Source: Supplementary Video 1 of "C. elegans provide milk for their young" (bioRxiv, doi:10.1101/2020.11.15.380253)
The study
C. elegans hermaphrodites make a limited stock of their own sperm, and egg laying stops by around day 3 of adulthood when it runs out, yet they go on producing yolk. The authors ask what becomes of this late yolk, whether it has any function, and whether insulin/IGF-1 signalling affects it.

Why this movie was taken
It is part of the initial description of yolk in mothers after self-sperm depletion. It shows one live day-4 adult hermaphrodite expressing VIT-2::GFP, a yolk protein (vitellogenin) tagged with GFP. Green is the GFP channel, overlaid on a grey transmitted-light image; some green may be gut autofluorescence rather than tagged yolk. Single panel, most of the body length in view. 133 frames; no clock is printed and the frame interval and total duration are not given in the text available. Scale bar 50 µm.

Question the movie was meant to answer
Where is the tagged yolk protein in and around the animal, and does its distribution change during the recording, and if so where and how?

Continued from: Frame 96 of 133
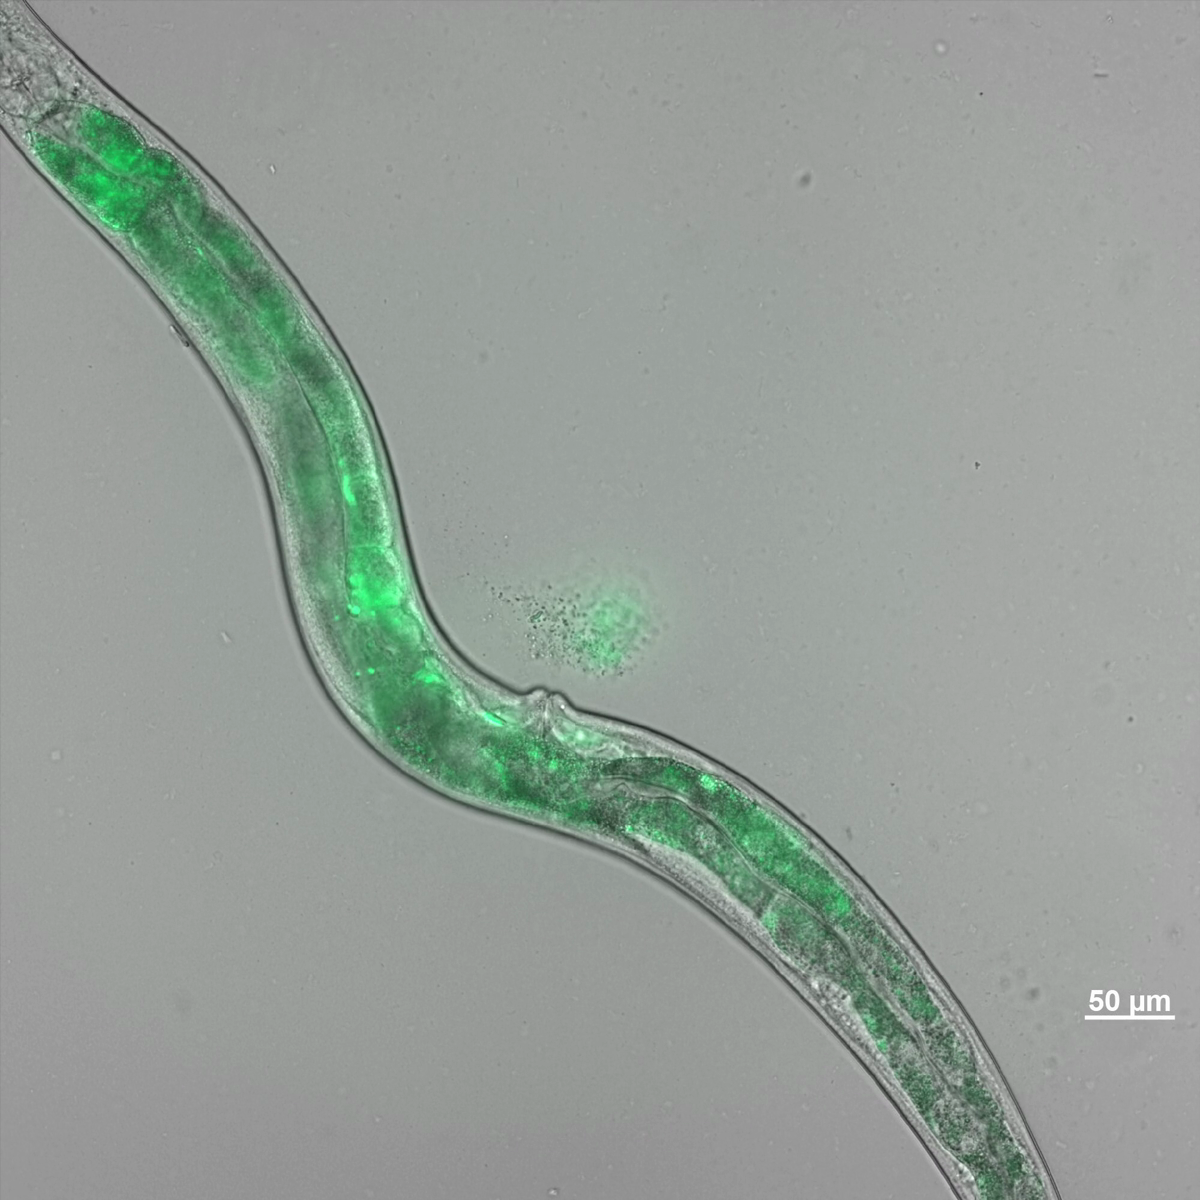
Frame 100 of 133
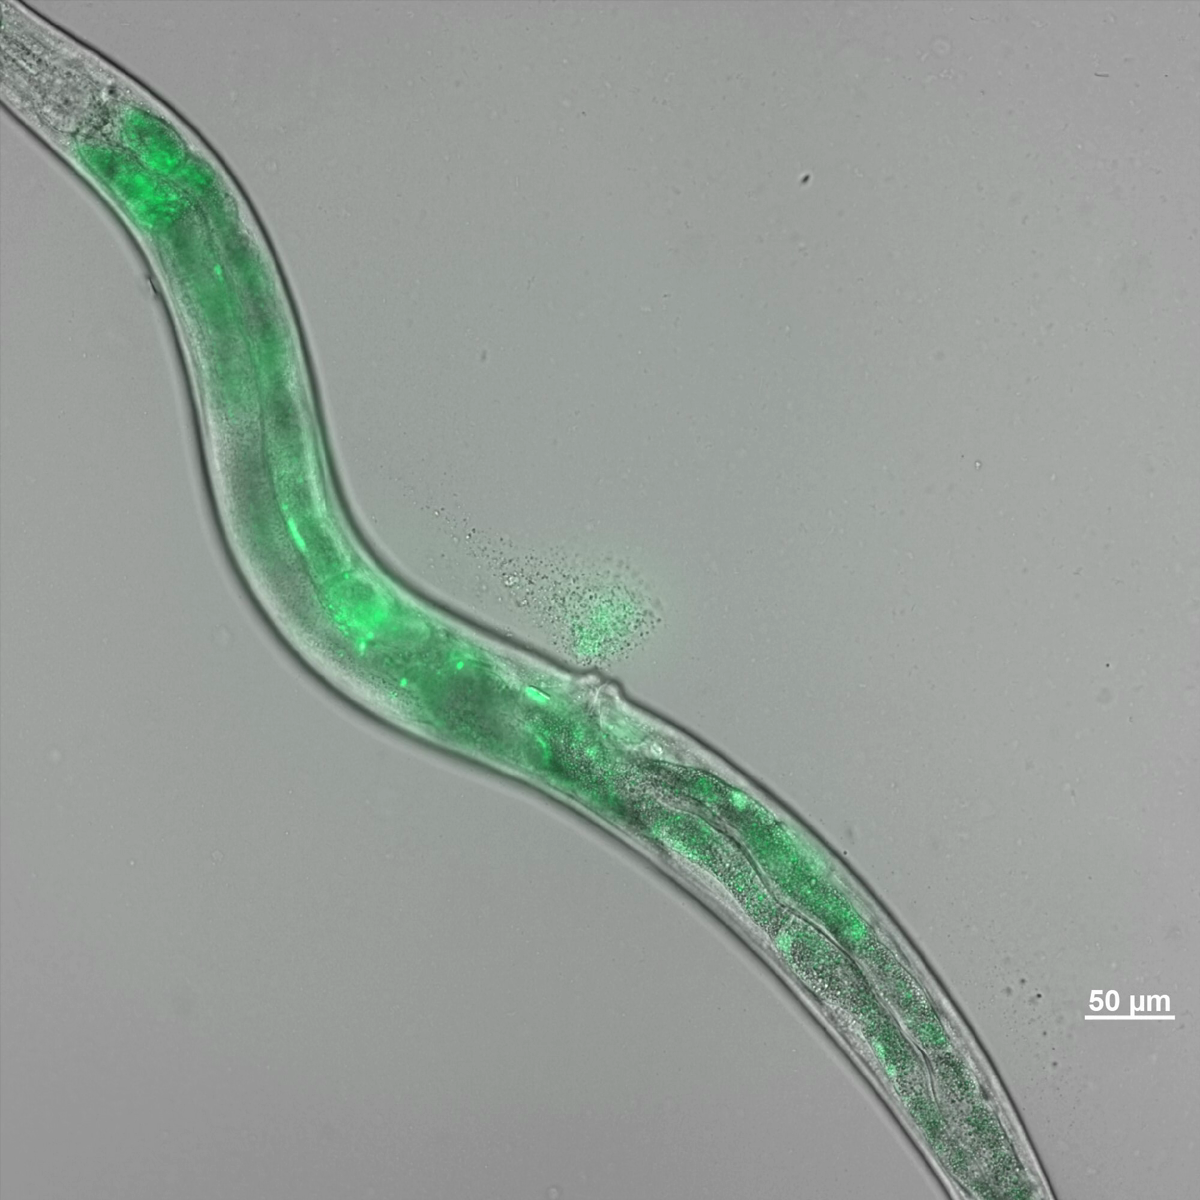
The mother is now crawling backward, and no new yolk leaves her. Her reversed wave speeds up: body-wall muscles carry the ventral bend headward from just ahead of the vulva onto the oocyte-like block, and her body begins to slip tailward, some 10 to 15 µm at the vulva. The vulval region straightens and its lips return to the expelled yolk. The VIT-2::GFP cloud stays nearly in place and shows no fresh clump or neck, so their closeness reflects her movement, not a fifth release. The sliver ahead of the vulva persists without refilling.

Outside, a focus shift in the last frame resolves much of the VIT-2::GFP haze into fine labelled grains among the dark ones. This strengthens the idea of a particulate yolk suspension and suggests focus explains part of the separation I saw earlier. The sparse grains trailing forward still show little signal, so mixed content remains possible.

The oocyte-like block stays bright and bounded as the bend reaches it; the blurring of patches behind it is probably focus, not yolk transfer.

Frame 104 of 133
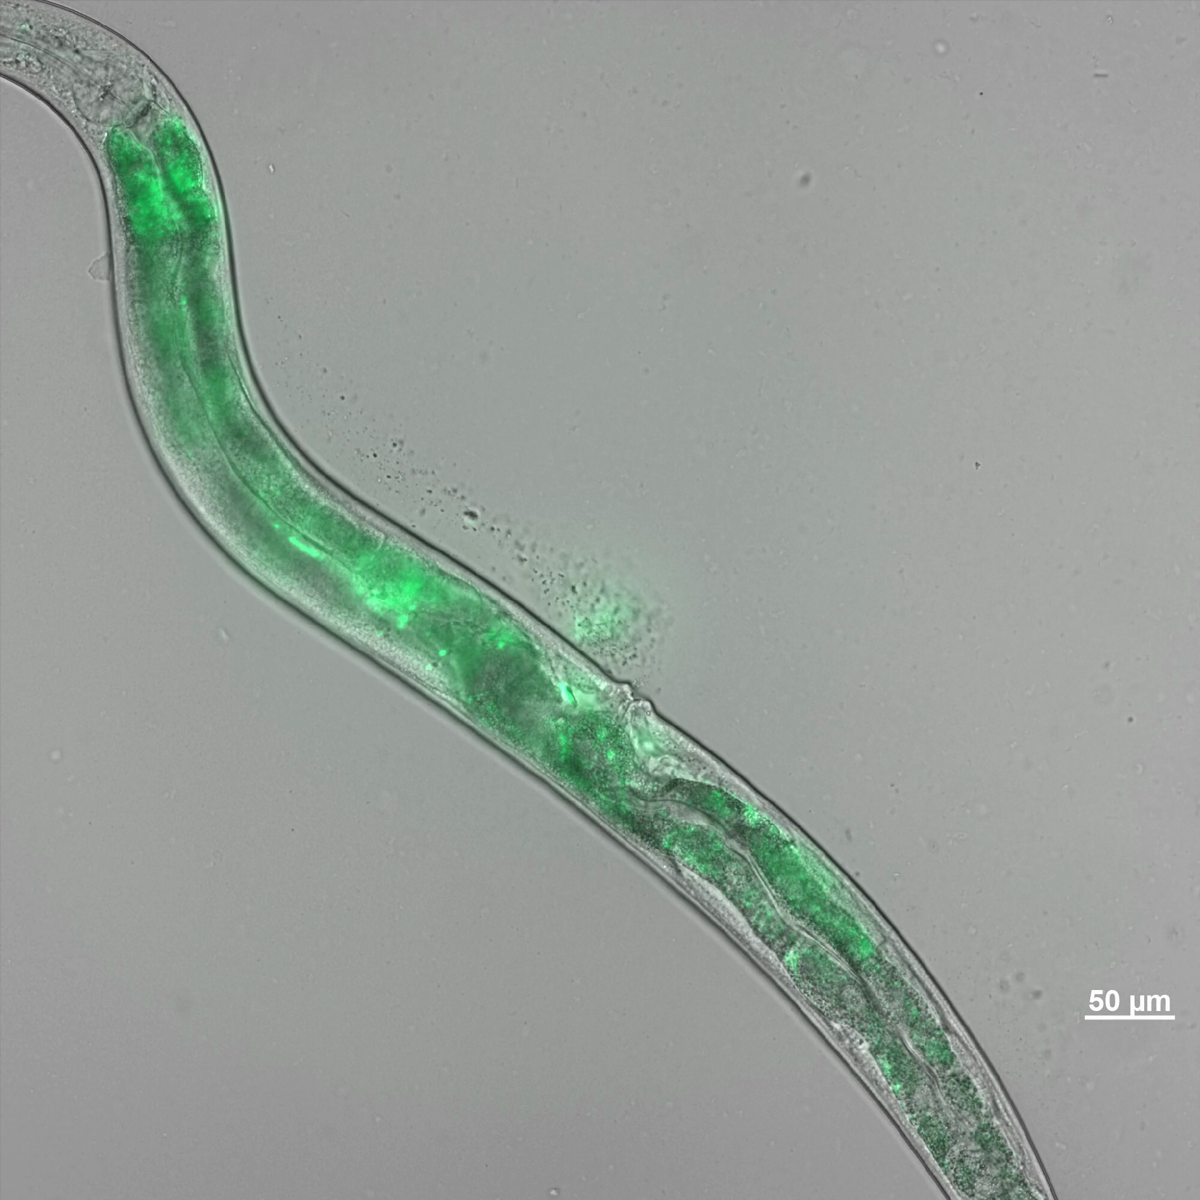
The mother keeps backing away from her expelled yolk, and she vents no more. Her body-wall muscles pass the ventral bend headward off the oocyte-like block onto the more anterior gut, while a dorsal bend tightens behind the pharynx and her body slips gradually tailward. The vulval lips slide behind the VIT-2::GFP cloud, which stays almost in place with no neck or fresh clump, so it is detached from her. Loose grains now lie in a sparse trail along her ventral side; they look coarser mainly because focus shifts in the last frame.

That shift also shows thin VIT-2::GFP strands among pale folds beside the vulva, probably residual yolk between the walls of a collapsed uterus, not refilling.

The oocyte-like block becomes irregular as the bend leaves it, before the sharpest focus change. Tissue rotation may explain this, but it makes my reading of one intact, rounded oocyte less secure: some of that signal could be yolk around oocytes. None visibly travels to the uterus.

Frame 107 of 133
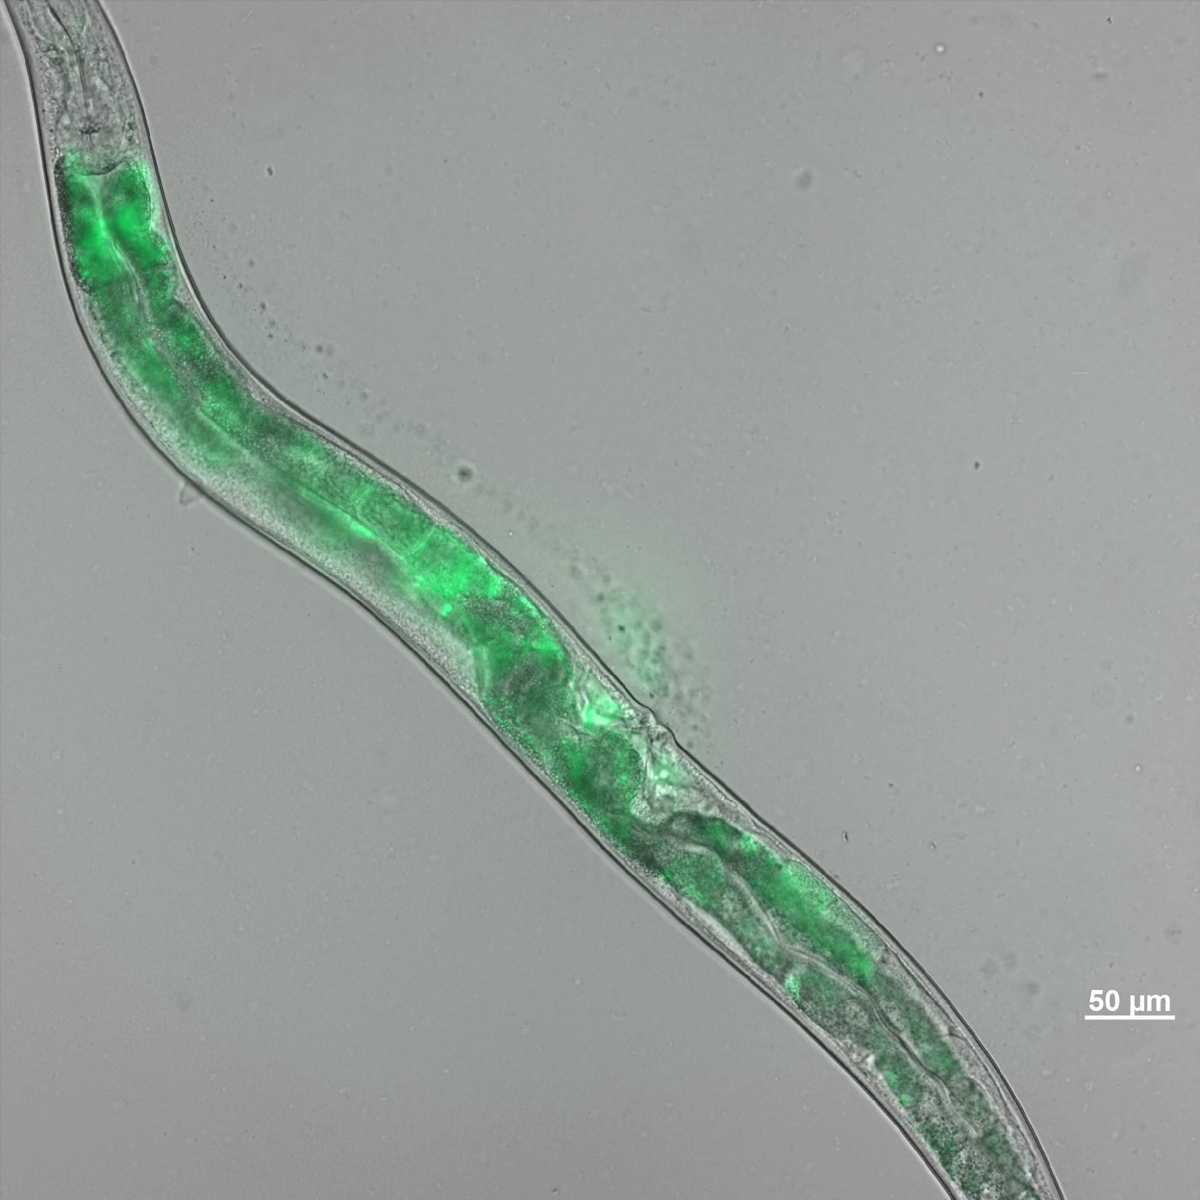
The mother is still backing away, now with shallower bends, and releases no more yolk. Her body-wall muscles let the dorsal bend behind the pharynx straighten, the ventral bend ahead of the oocyte-like block becomes shallower, and a slight dorsal bend forms beside that block as her body slips gradually tailward. The VIT-2::GFP cloud now shifts partly along with her and loosens, probably dragged by the fluid at her cuticle. With no neck or fresh clump at the lips, this is stirring, not a fifth pulse.

Thin VIT-2::GFP strands remain among the pale folds beside the vulva. They look slightly fuller, but focus has changed too, so this is not good evidence of refilling.

Farther forward, the oocyte-like block squares up again between straight cross-boundaries. That reversal restores some confidence in stacked oocytes, and suggests tissue rotation or focus caused the irregular outline. The deposit beside the gut thins into a longer streak, again like soft yolk being deformed rather than transported.

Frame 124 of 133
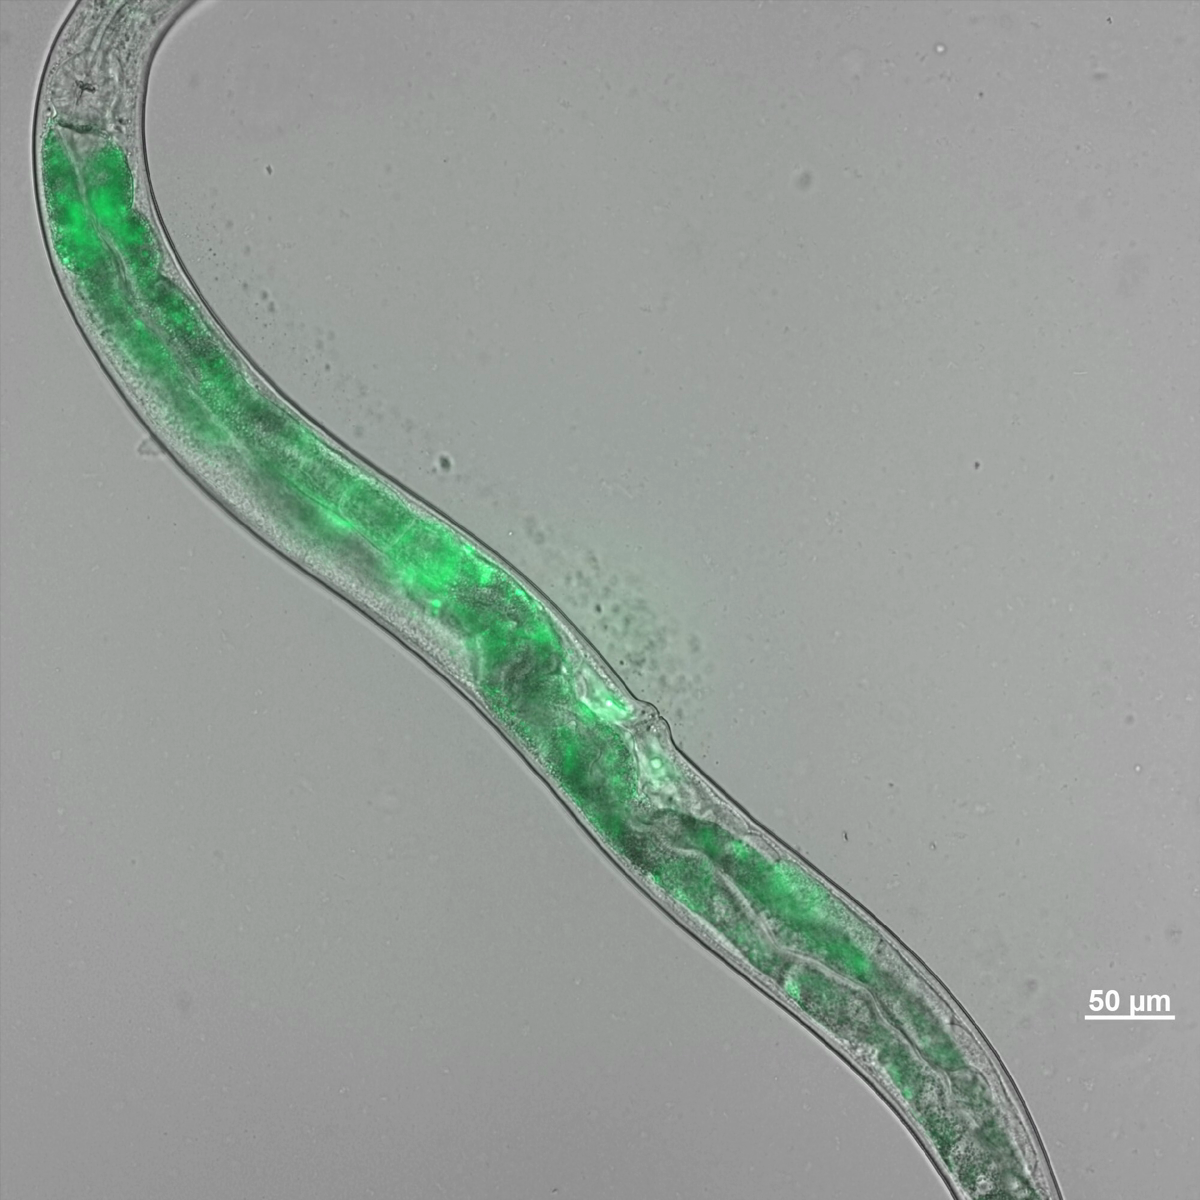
The mother stops backing away and rests with her uterus nearly empty. Early in the interval, ventral muscles of her neck and anterior body shorten, turning the pharynx toward the ventral side as her body slips slightly headward. She then holds almost still, and the vulva stays near the expelled yolk. No neck or fresh clump forms at the lips, so nothing suggests a fifth pulse.

Outside, the VIT-2::GFP haze pales while its grains stay nearby, probably as fine labelled material diffuses or settles, though focus and bleaching may contribute. Beside the vulva, thin labelled strands and small droplets persist among the pale folds without building into a pool. Any refilling from gut or gonad is therefore too slow to see here.

The oocyte-like block keeps its boundaries and signal. The streak beside the gut dims, returns and dims again with focus while she barely moves, so my earlier reading of its changes as deformation of soft yolk is less secure.

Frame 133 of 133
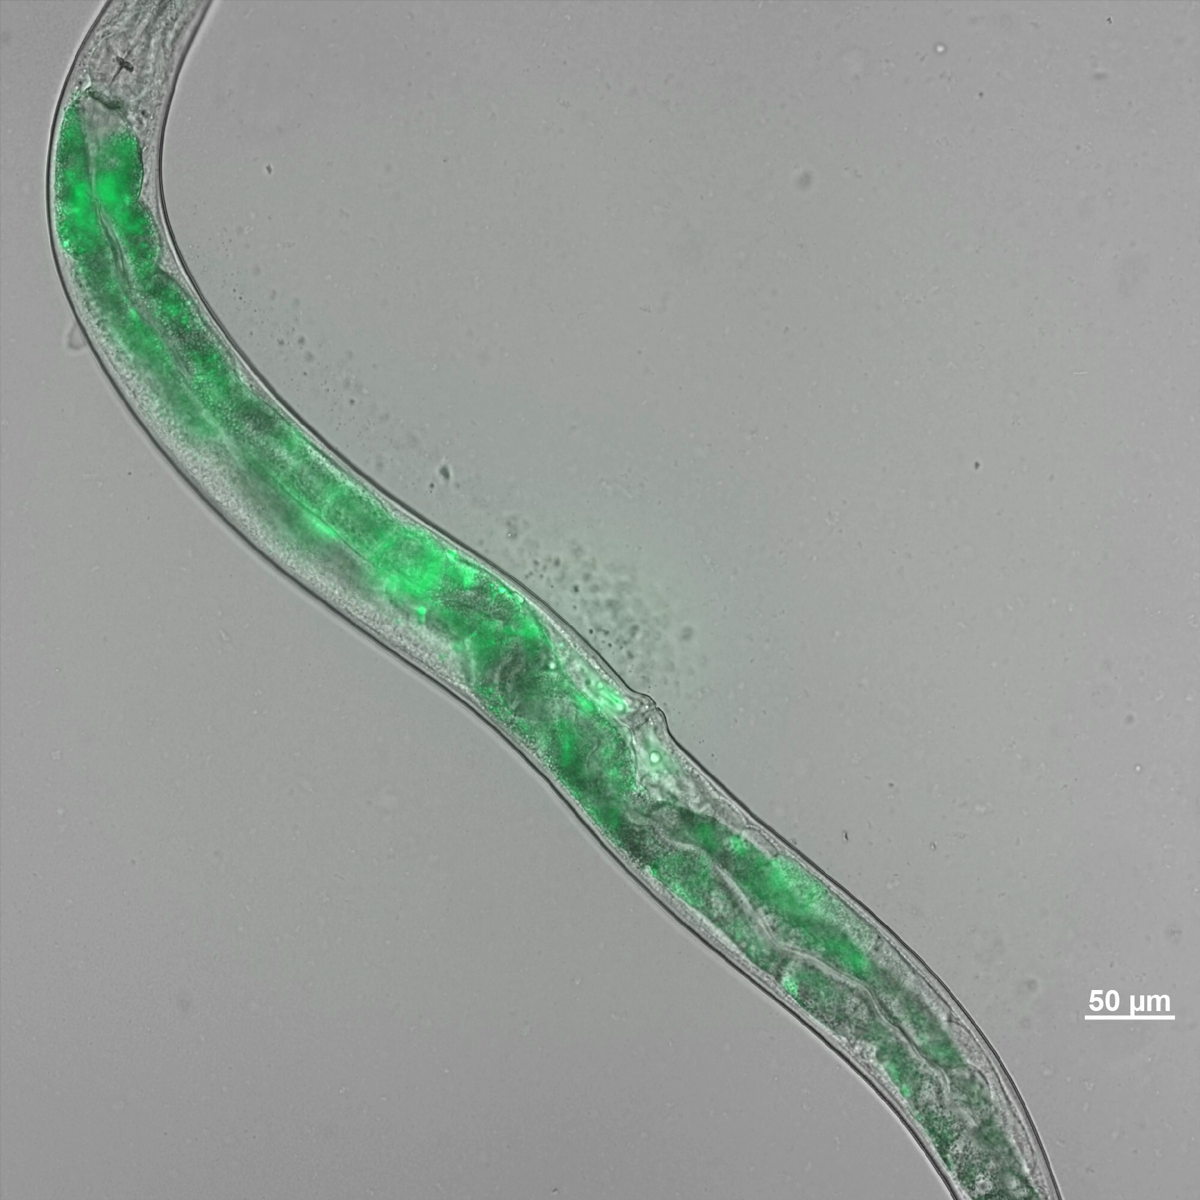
The mother keeps her nearly empty uterus closed to release to the end of the recording, while her anterior body slowly creeps headward. Her neck and pharynx advance around the existing ventral bend, and the vulva shifts only slightly as the posterior body stays almost still. This looks like gentle forward movement, with no sign of squeezing. No neck or fresh clump appears at the lips. The expelled grains stay nearby within a thin VIT-2::GFP haze, and the strands and small droplet among the folds beside the vulva do not build into a pool.

Overall, the tagged yolk moved from the probable uterine pool through the vulva to the outside in four pulses, two tiny and two large, without an eggshell. Vulval and uterine muscle contraction is the likeliest driver, though not directly resolved. The gut and the bounded, oocyte-like blocks keep their signal, so venting emptied one compartment selectively. How yolk reached the uterus was never seen, so passage from body cavity or gonad remains a guess.

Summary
The intestine makes vitellogenins and secretes them into the body cavity, and oocytes normally take them up. In this day-4 mother, self-sperm are presumably exhausted, and no row of shelled embryos is visible. VIT-2::GFP instead fills a pool beside the vulva, probably in the uterine lumen (frame 1). No clock is available, so times are frame numbers.

She vented in four pulses. Two tiny grainy puffs left the vulva at frames 12 and 46, each dispersing within about six frames and costing the pool nothing measurable. Both came as a tailward body wave was just turning the vulva from dorsal to ventral bending. At frame 68, with her body slowing and nearly straight, she ejected a far larger plume; by frame 69 it was labelled and the pool had lost over half its bright area. A fourth pulse at frame 82 raised the external signal by nearly half again and left only a sliver inside. From about frame 84 her body wave reversed; she then backed away and rested, with no further release or visible refilling to frame 133, while the expelled grains spread. Brief vulval and uterine muscle contraction is the likeliest driver, but it was never directly resolved.

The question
The movie answers this clearly for release, but only partly for the internal compartments. Tagged yolk starts in the pool beside the vulva, in bounded blocks farther forward that are probably oocytes, and in patches around them; gut signal may include autofluorescence. Its distribution changes: yolk leaves through the vulva as shell-less, particulate material. Frames 12-14 and 46-48 show the small puffs, frames 68-69 the plume joined to the lips and the pool's collapse, and frames 82-84 the fourth pulse. The blocks and gut keep their signal to frame 133. The uterine location is inferred, though supported by the matched loss and gain. How yolk reached the uterus is not shown; other work finds yolk in the oviduct and inside uterine cells of post-reproductive worms (PMC9649609).

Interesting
1. Release is pulsatile, and the two small puffs share a phase of the body wave, as egg-laying contractions do, whereas the bulk pulses came while she lay nearly still. Worms sterilised by FUDR keep their egg-laying circuit in its inactive state, apparently because no eggs stretch the uterus (PMC5142809). A yolk-filled uterus might supply that stretch instead. Pulsing is well supported; the phase rests on two events and the circuit is a guess. Test: image calcium in vulval muscles and HSN neurons alongside VIT-2::GFP, silence them, and compare filled with emptied uteri.

2. Venting spares the oocyte-like blocks, and no refilling is seen. Free and internalised yolk may be separate stores, with slow entry into the uterus. Confidence is moderate, because focus and rotation altered the blocks' outlines. Test: photoconvert tagged yolk in one compartment and track it for hours, with membrane markers and *rme-2* mutants.

3. The expelled grains and the VIT-2::GFP haze overlap only partly (frame 96), although refocusing at frame 100 reveals labelled grains. The fluid may be mixed, carrying lipid, other proteins or unlabelled yolk. Confidence is low. Test: confocal imaging with a lipid dye and a second tagged vitellogenin, plus proteomics of collected fluid.

